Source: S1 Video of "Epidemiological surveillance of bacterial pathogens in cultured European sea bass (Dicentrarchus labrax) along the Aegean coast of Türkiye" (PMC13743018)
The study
The authors collect moribund or freshly dead European sea bass from offshore cage farms during natural disease outbreaks (2020–2025). They examine the fish for lesions, look at fresh blood and organ imprints under the microscope, and culture bacteria for presumptive identification by phenotypic and biochemical tests.

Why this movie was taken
It is an example of the rapid blood check used in routine field diagnosis. It shows a fresh, unstained wet mount of peripheral blood from one adult sea bass with a natural infection presumptively identified as Vibrio (Listonella) anguillarum. There is a single phase-contrast view, filmed with a smartphone mounted on the microscope eyepiece. There is no fluorescent marker; contrast comes from the optics alone. The paper identifies the nucleated blood cells in the field as fish erythrocytes. Small shifts of the whole frame come from field recording conditions. The frame interval, magnification and scale are not stated, and no scale bar or clock is visible in the frames supplied.

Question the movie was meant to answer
What can be seen in the fresh blood of this fish besides its blood cells, and how does it look and behave?

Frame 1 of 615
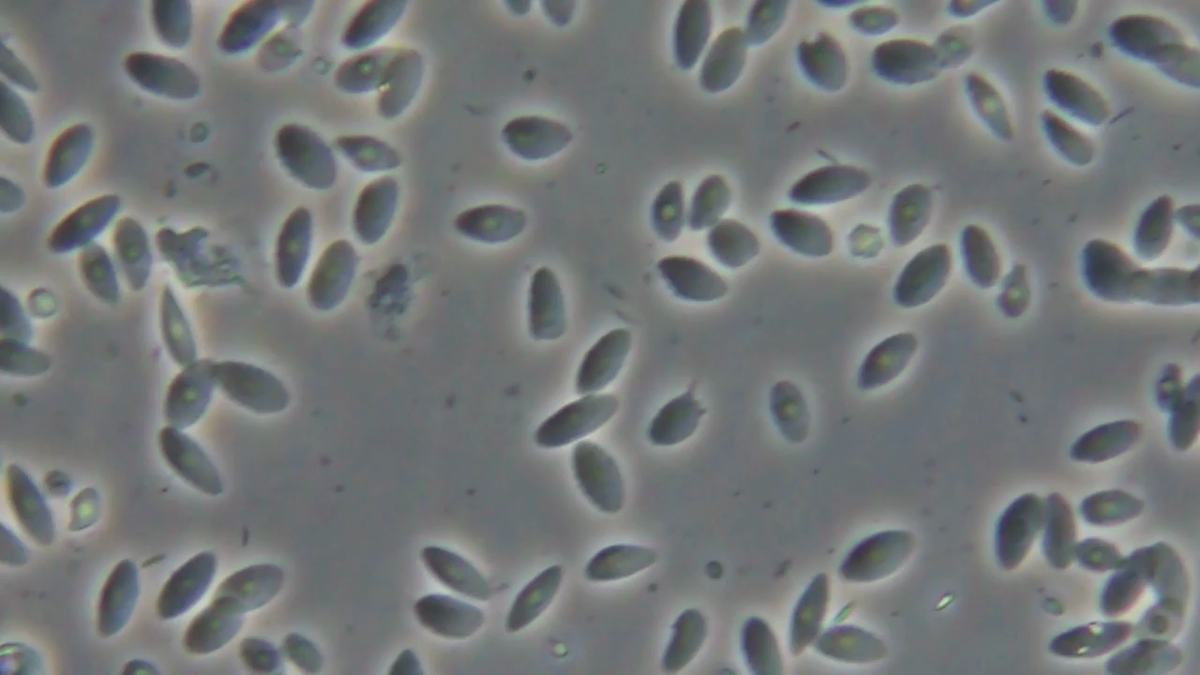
Blood from a sick sea bass is on view here, and the question is whether bacteria share the plasma with its cells. Most of the cells are erythrocytes, flattened ellipses that keep their nucleus, seen in many as a small central spot; packed with haemoglobin, they carry oxygen and drift passively once out of the vessel. A few smaller, rounder or irregular cells could be leukocytes, thrombocytes or damaged erythrocytes, which cannot be told apart unstained.

Healthy fish blood should be essentially free of bacteria. In vibriosis, known from other work, *V. anguillarum* enters through skin, gills or gut, scavenges host iron and multiplies in the blood; it is a short, slightly curved rod driven by a polar flagellum. The movie can therefore test for self-propelled rods, though motility alone would not name the species.

Most erythrocytes still have smooth outlines and remain separate or in small contact groups, so the red cells have not lysed wholesale. A few are notched or carry spiky projections, and ragged granular masses lie among them, probably remnants of broken cells or clotted material; disease, death or slide preparation could each cause this. Tiny dark specks and short rods lie in the plasma and against some erythrocytes, consistent with bacteria, but one still frame cannot show whether they swim.

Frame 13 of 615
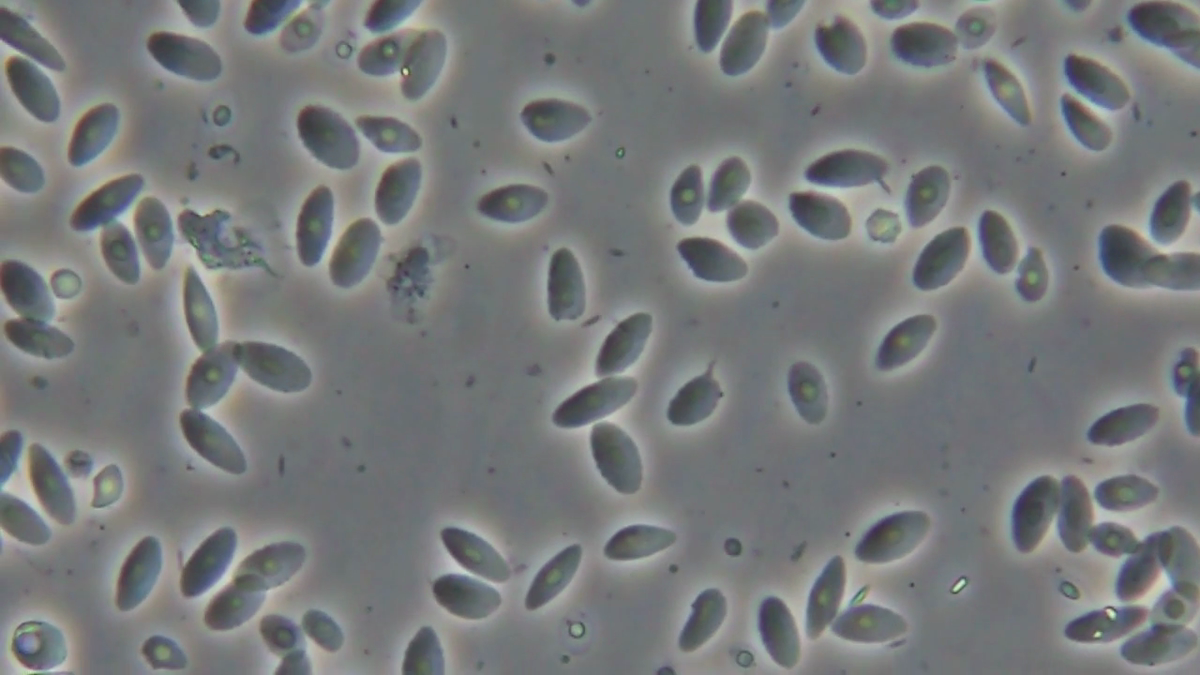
Short rods in the plasma are now changing place relative to the erythrocytes, which shows that living, swimming bacteria very probably share this blood. The erythrocytes shift together and keep their spacing and contacts, as expected when the whole view slips, but the rods do not follow them. Beside the branched group of touching erythrocytes, a single rod starts below the lowest cell, advances roughly along its long axis past it by about one erythrocyte length in eight frames, then backs along nearly the same path by about half that in four. Specks close by hardly move meanwhile. Plasma flow should carry rod and specks alike, and Brownian jitter would not give so directed a path.

Such back-and-forth travel would fit a polar flagellum reversing its rotation, as known in *Vibrio alginolyticus* (PMC4640873), though no flagellum is resolved. A second rod near the same cells makes a similar excursion. Many round specks barely move and could be debris or non-swimming cells. The erythrocytes, including the spiky one, and the granular masses keep their form, so no new lysis is visible.

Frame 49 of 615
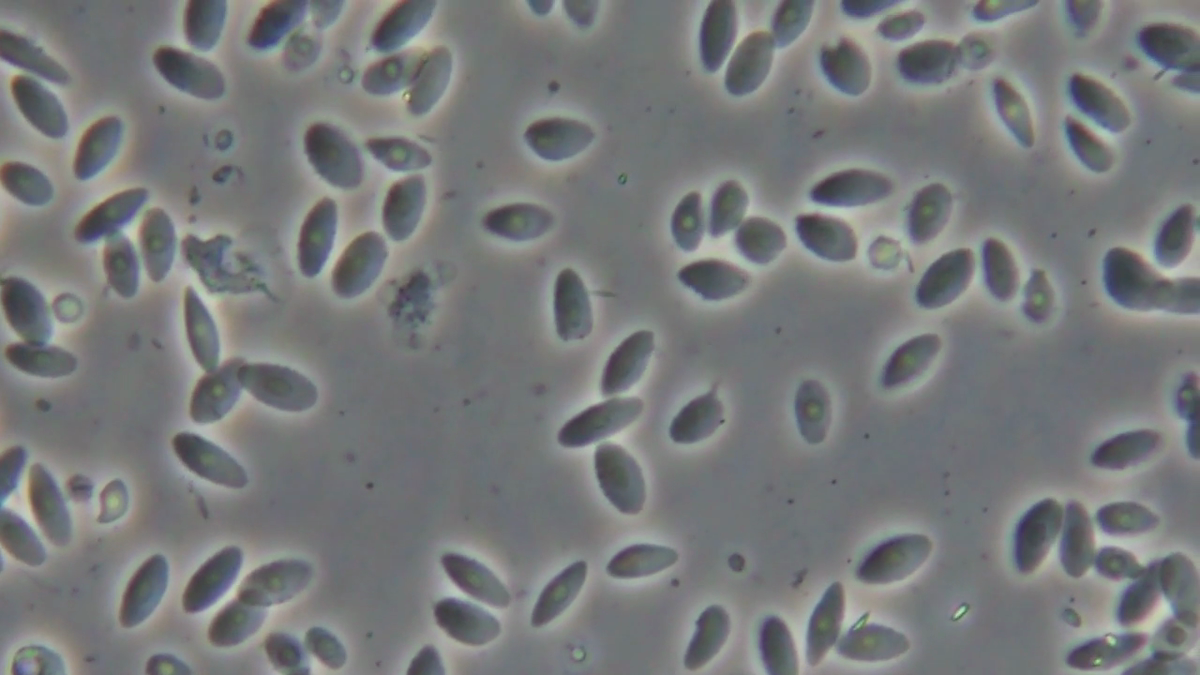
More than one rod is now swimming here, strengthening the case for motile bacteria in this blood. In the open plasma to the right, rods appear at different places and angles, while neighbouring erythrocytes and a small pair of specks hold their spacing; the shared drift therefore cannot explain the rods. Between the upright central erythrocyte and a ring of four others, two or three rods cross at once, so turning, leaving focus and exchange of one rod for another all occur.

Rods also come and go at cell surfaces: one shows at the tip of an isolated erythrocyte, another beside the small crenated cell, and one now projects from the upright central erythrocyte. Such brief contacts look more like collisions than firm attachment. The spike on one upper-right erythrocyte has vanished, so it was probably a touching rod, whereas the spiky central erythrocyte keeps its projection and looks truly deformed.

The red cells are not quite still either: the lowest cell of the ring pivots by about 20 degrees without changing shape. Erythrocytes cannot swim, so a slow local current or knocks probably turn it. No erythrocyte visibly lyses.

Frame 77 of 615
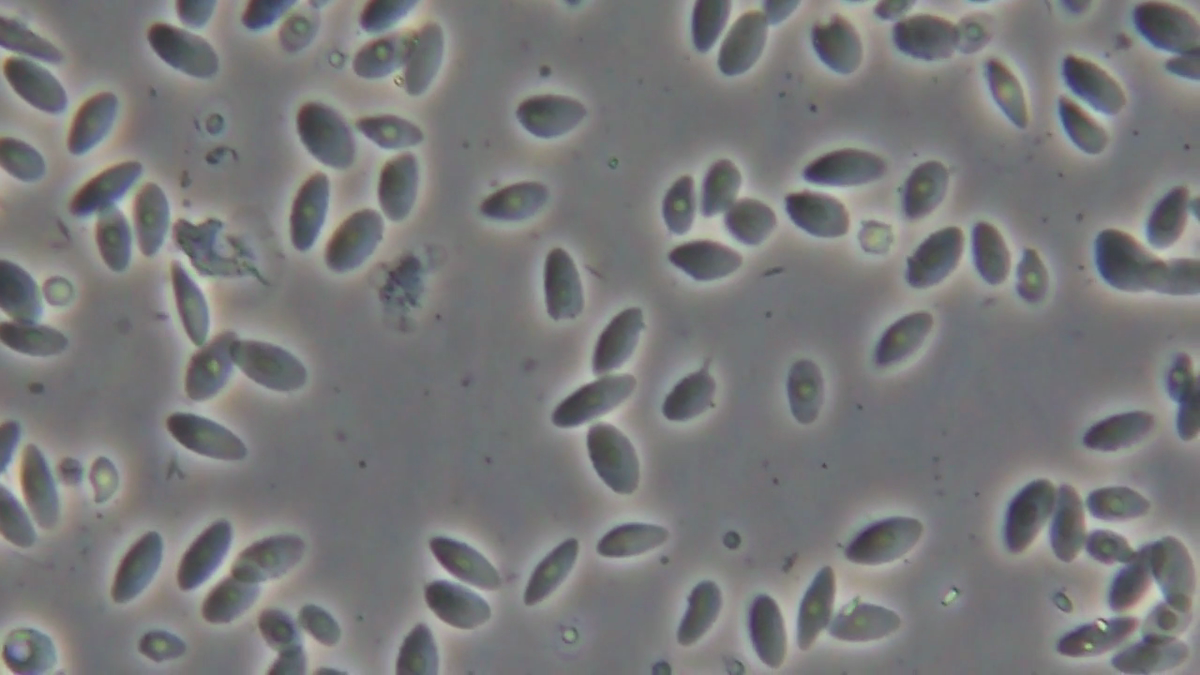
Swimming rods are not confined to the open plasma on the right. They now also pass among the erythrocytes on the left, so motile bacteria are probably spread through this drop of blood. Near the ragged granular mass, rods turn up at changing places and angles, some sharp and some blurred, while the column of specks above the mass and the neighbouring erythrocytes keep their spacing. The blurred rods are probably leaving the focal plane or moving during the exposure, as expected of cells swimming in three dimensions.

More rods are visible here at the end than at the start, but this most likely reflects arrival or focus rather than growth, since division normally takes many minutes. The V-shaped form below the lowest left erythrocyte is probably a rod against a small dark speck: this rod slid past the speck, swam clear of it and came back, so a dividing pair is unlikely.

The rod at the upright central erythrocyte leaves, noses the tip of the neighbouring cell, returns to touch the upright cell again, and ends just off its surface. Such repeated short visits support brief contact over firm attachment. The granular masses show no visible capture of rods, and no erythrocyte lyses.

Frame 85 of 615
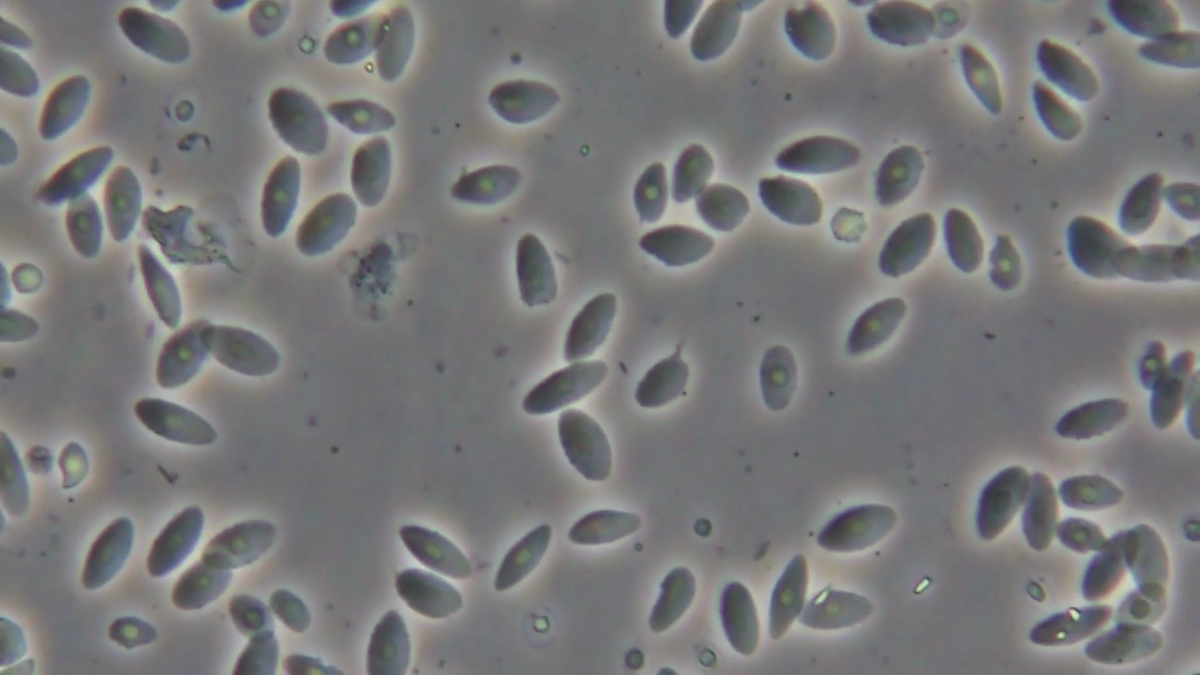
A swimming rod seems to push a small dark speck about below the lowest left erythrocyte, a direct sign that it generates force. The V seen before is not a joined pair: rod and speck come apart with a clear gap early in this interval. The rod then moves back, meets the speck end-on, lies in line with it and finally forms a fork with it. As they meet, the speck shifts away from the erythrocyte by about a quarter of a cell length with the rod's end, although it had kept its place until then and the red cells keep their spacing. The speck could be debris or a non-swimming bacterium; nothing here shows division.

Other rods keep visiting erythrocyte surfaces. One briefly gives an isolated erythrocyte in the upper middle a pointed tip, and another touches the upright cell below it, then lies just off its edge. The spiky erythrocyte keeps both its main projection and a small dark dot at its side, so that dot is a speck lodged against the cell rather than a passing rod. The bright rod-like particles at lower right keep their place among the erythrocytes, so they give no evidence of swimming. No erythrocyte lyses.

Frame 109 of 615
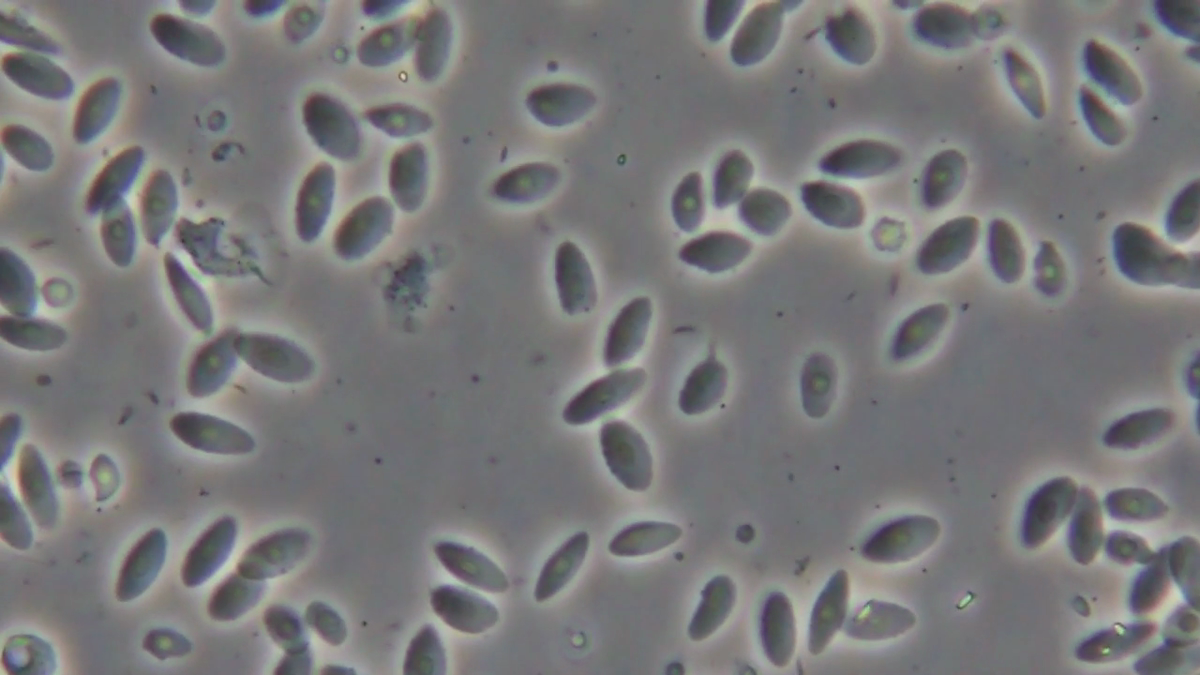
A single swimming rod can now be followed turning in the open plasma, which strengthens the case for active propulsion. It starts as a short dark body right of an isolated erythrocyte, shrinks almost to a dot, lengthens again as it closes on that cell, then heads away at a new angle. The changing length fits a rod tilting towards and away from end-on view.

A longer rod leaves the crenated cell, travels roughly along its long axis to the same erythrocyte, then retreats while blurring out of focus. This resembles the earlier out-and-back path and would fit flagellar reversal. The vertical row of specks nearby keeps its spacing, so local flow is a poor explanation.

Below the lowest left erythrocyte, the rod that had been pushing a dark speck backs off and swims to the far tip of that cell. The speck stays behind at its new place, so the two were never joined. Another rod runs across to the projection of the spiky erythrocyte and shuttles there. Other contacts stay brief, and no erythrocyte visibly lyses.

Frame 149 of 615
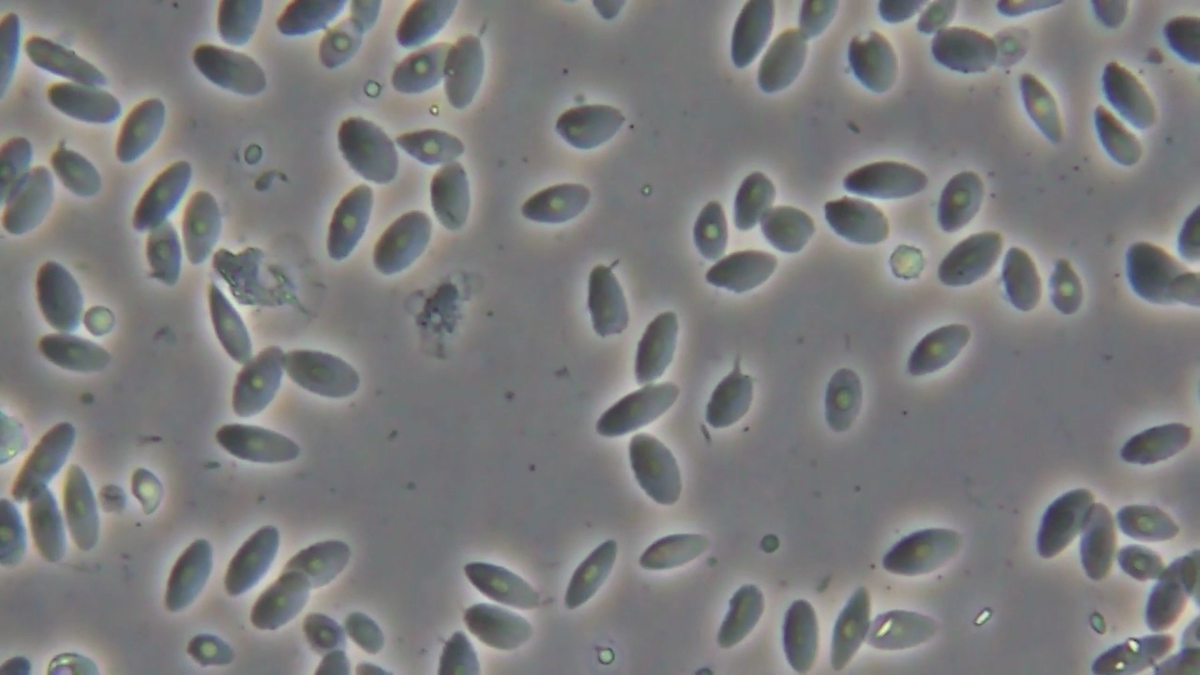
Motile rods keep bumping into erythrocytes, and they now gather visibly at several cell surfaces at once. The upright central erythrocyte gains small bumps along its edge and ends with a fine projection at its top. The lowest of the touching erythrocytes on the left carries several short rods at its edge in mid-interval and is nearly bare again at the end. Because the upright cell carried and lost a rod earlier, I read its projections as renewed contacts, though early crenation or firmer attachment remains possible. The spiky neighbour still keeps its main projection.

On the left, a long dark rod appears sharply in open plasma, then blurs and is gone, as expected of a swimmer crossing the focal plane. Beneath the touching erythrocytes, rods keep appearing at new positions and angles.

The nuclei brighten and the cells draw slightly closer across the whole field, which is refocusing and rescaling rather than aggregation. Within the ring of four, however, the lowest cell has gone on turning slowly, as a weak current would make it do. The granular masses show no capture of rods, and no lysis is visible.

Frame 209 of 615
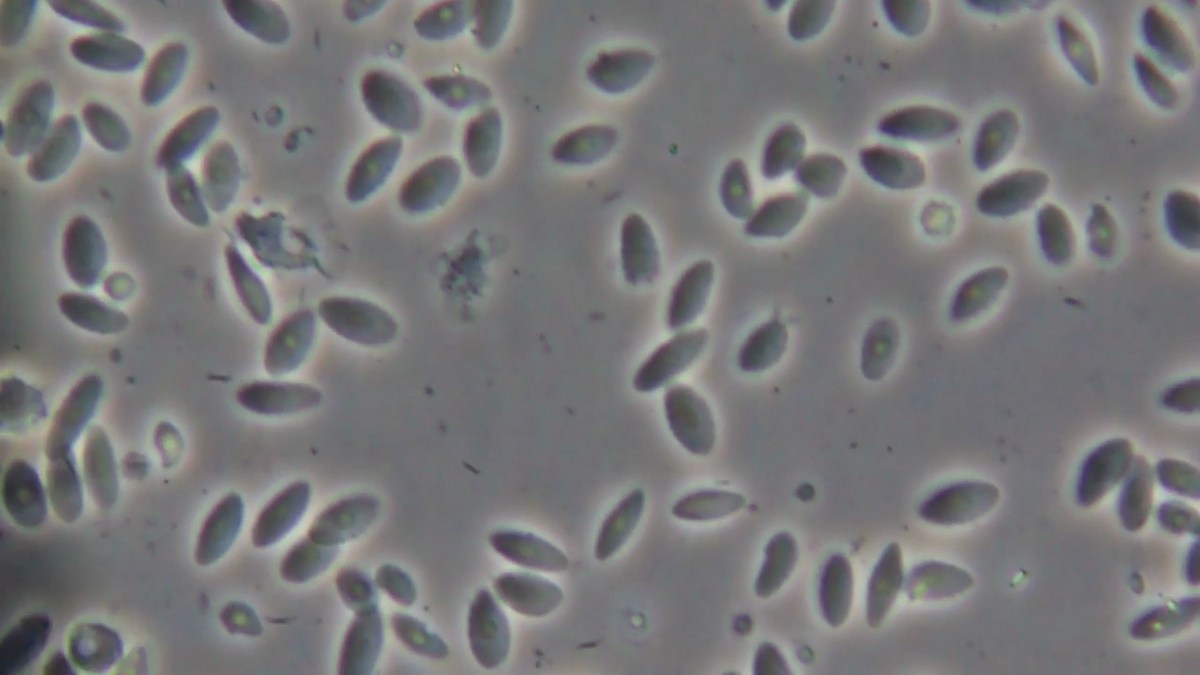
A single motile rod shuttles between two erythrocytes here, touching each and leaving again, which favours passing contact over firm attachment. The projection on the upright central erythrocyte first comes away. A rod then stands on that cell's top, crosses to the isolated cell above, touches it twice, returns to the upright cell and finally hovers between them. The two cells hardly move, so the rod supplies the motion. Staying in so small a gap suggests that nearby surfaces keep turning it back. One small fuzzy bump stays on the upright cell's flank, and the spiky neighbour still keeps its projection, fainter as focus changes.

Traffic is busiest around the touching erythrocytes on the left. A kinked form above the lowest cell is two rods that meet and then part, since they lie separate soon afterwards. Later one rod crosses the tip of the slender cell while another touches a nearby oval erythrocyte.

A rounded, rough-edged cell with bright granules, brought into view by the shift at the left, could be a leukocyte or a damaged cell. It shows no clear capture of rods, and no erythrocyte visibly lyses.

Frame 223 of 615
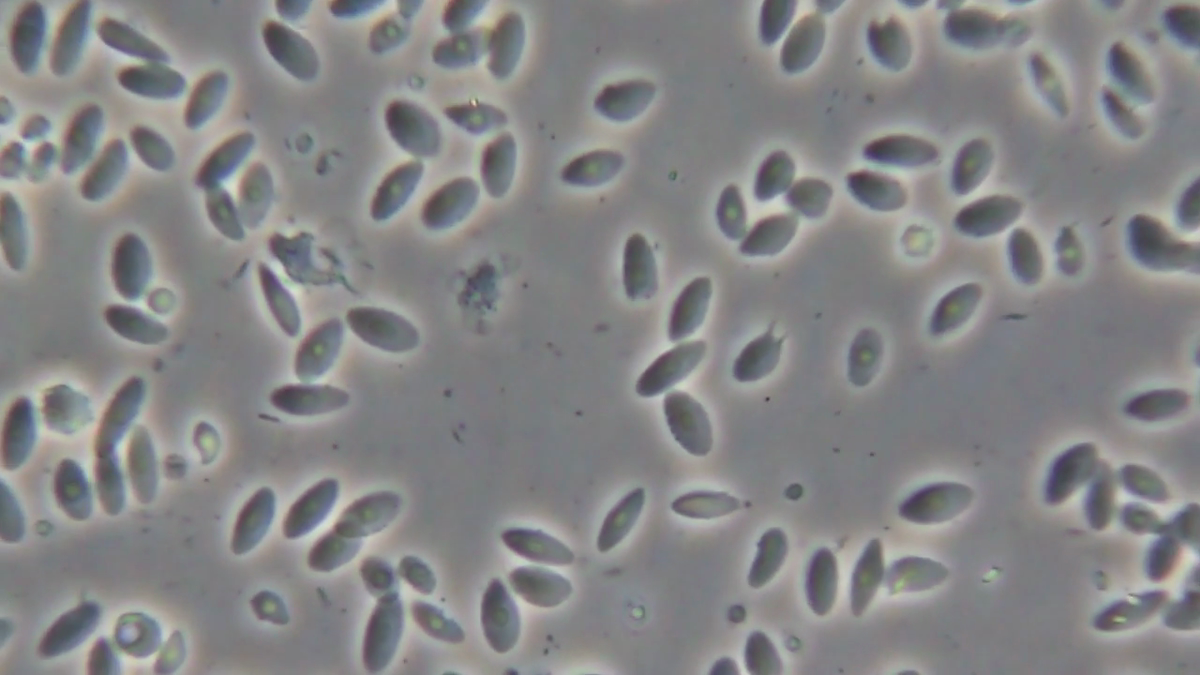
A swimming rod skirts the end of an erythrocyte here, showing how the bacteria meet cells and move on without attaching. It starts just above the left tip of the lowest touching erythrocyte, tilts as it nears the surface, stands at the tip itself, then lies below the cell. The erythrocyte keeps its position among its neighbours and the path is unbroken, so the rod's movement is its own. Collision and reorientation at the surface would explain the turn. Another rod, near the small cell lower left, swings from nearly horizontal to nearly upright with little net travel.

The spiky erythrocyte's projection becomes forked. The extra prong is a newly touching rod: it lay free in the plasma to the right, beside a round speck, then ran in and met the cell, while the older spike persists.

The possible leukocyte is now fully in view, with a scalloped outline; its granules look fainter, probably through refocusing rather than degranulation. It visibly engulfs nothing, and no erythrocyte visibly lyses.

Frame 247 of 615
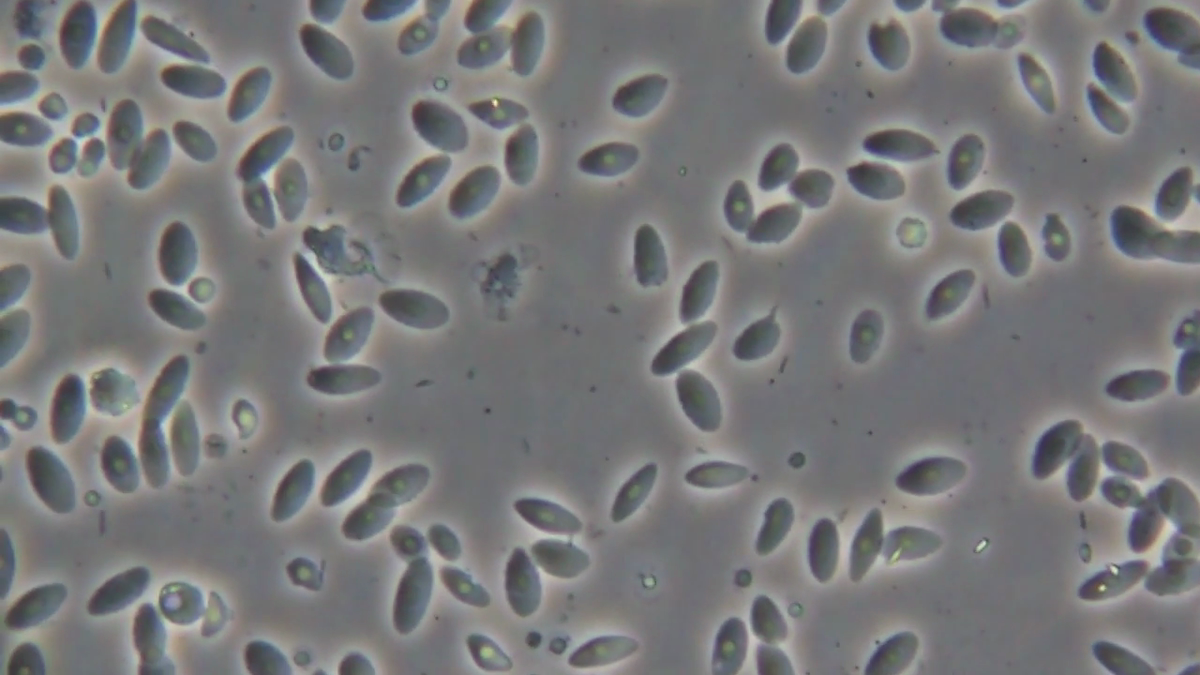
A rod swims past the possible leukocyte here and escapes untouched, giving one of the clearest turning paths so far. It appears beside a round speck above the tip of the neighbouring long erythrocyte, crosses to just above the scalloped cell, then turns through roughly a right angle and heads into open plasma beside the paired oval erythrocytes. The speck and cells keep their spacing, and the rod's long axis swings to match its new course, as self-propulsion predicts. A flagellar reversal or a brush with the cell could cause the turn; the movie does not decide between them.

The scalloped cell extends nothing towards the rod. Its bright granules return and fade again with focus, supporting refocusing over degranulation.

The spiky erythrocyte loses its extra prong, briefly gains another on the same side, and loses that too, while its older spike stays, as expected if touching rods make the forks. Farther right, a rod circles an isolated tilted erythrocyte, touching its tip early and ending just off its flank. No erythrocyte visibly lyses.

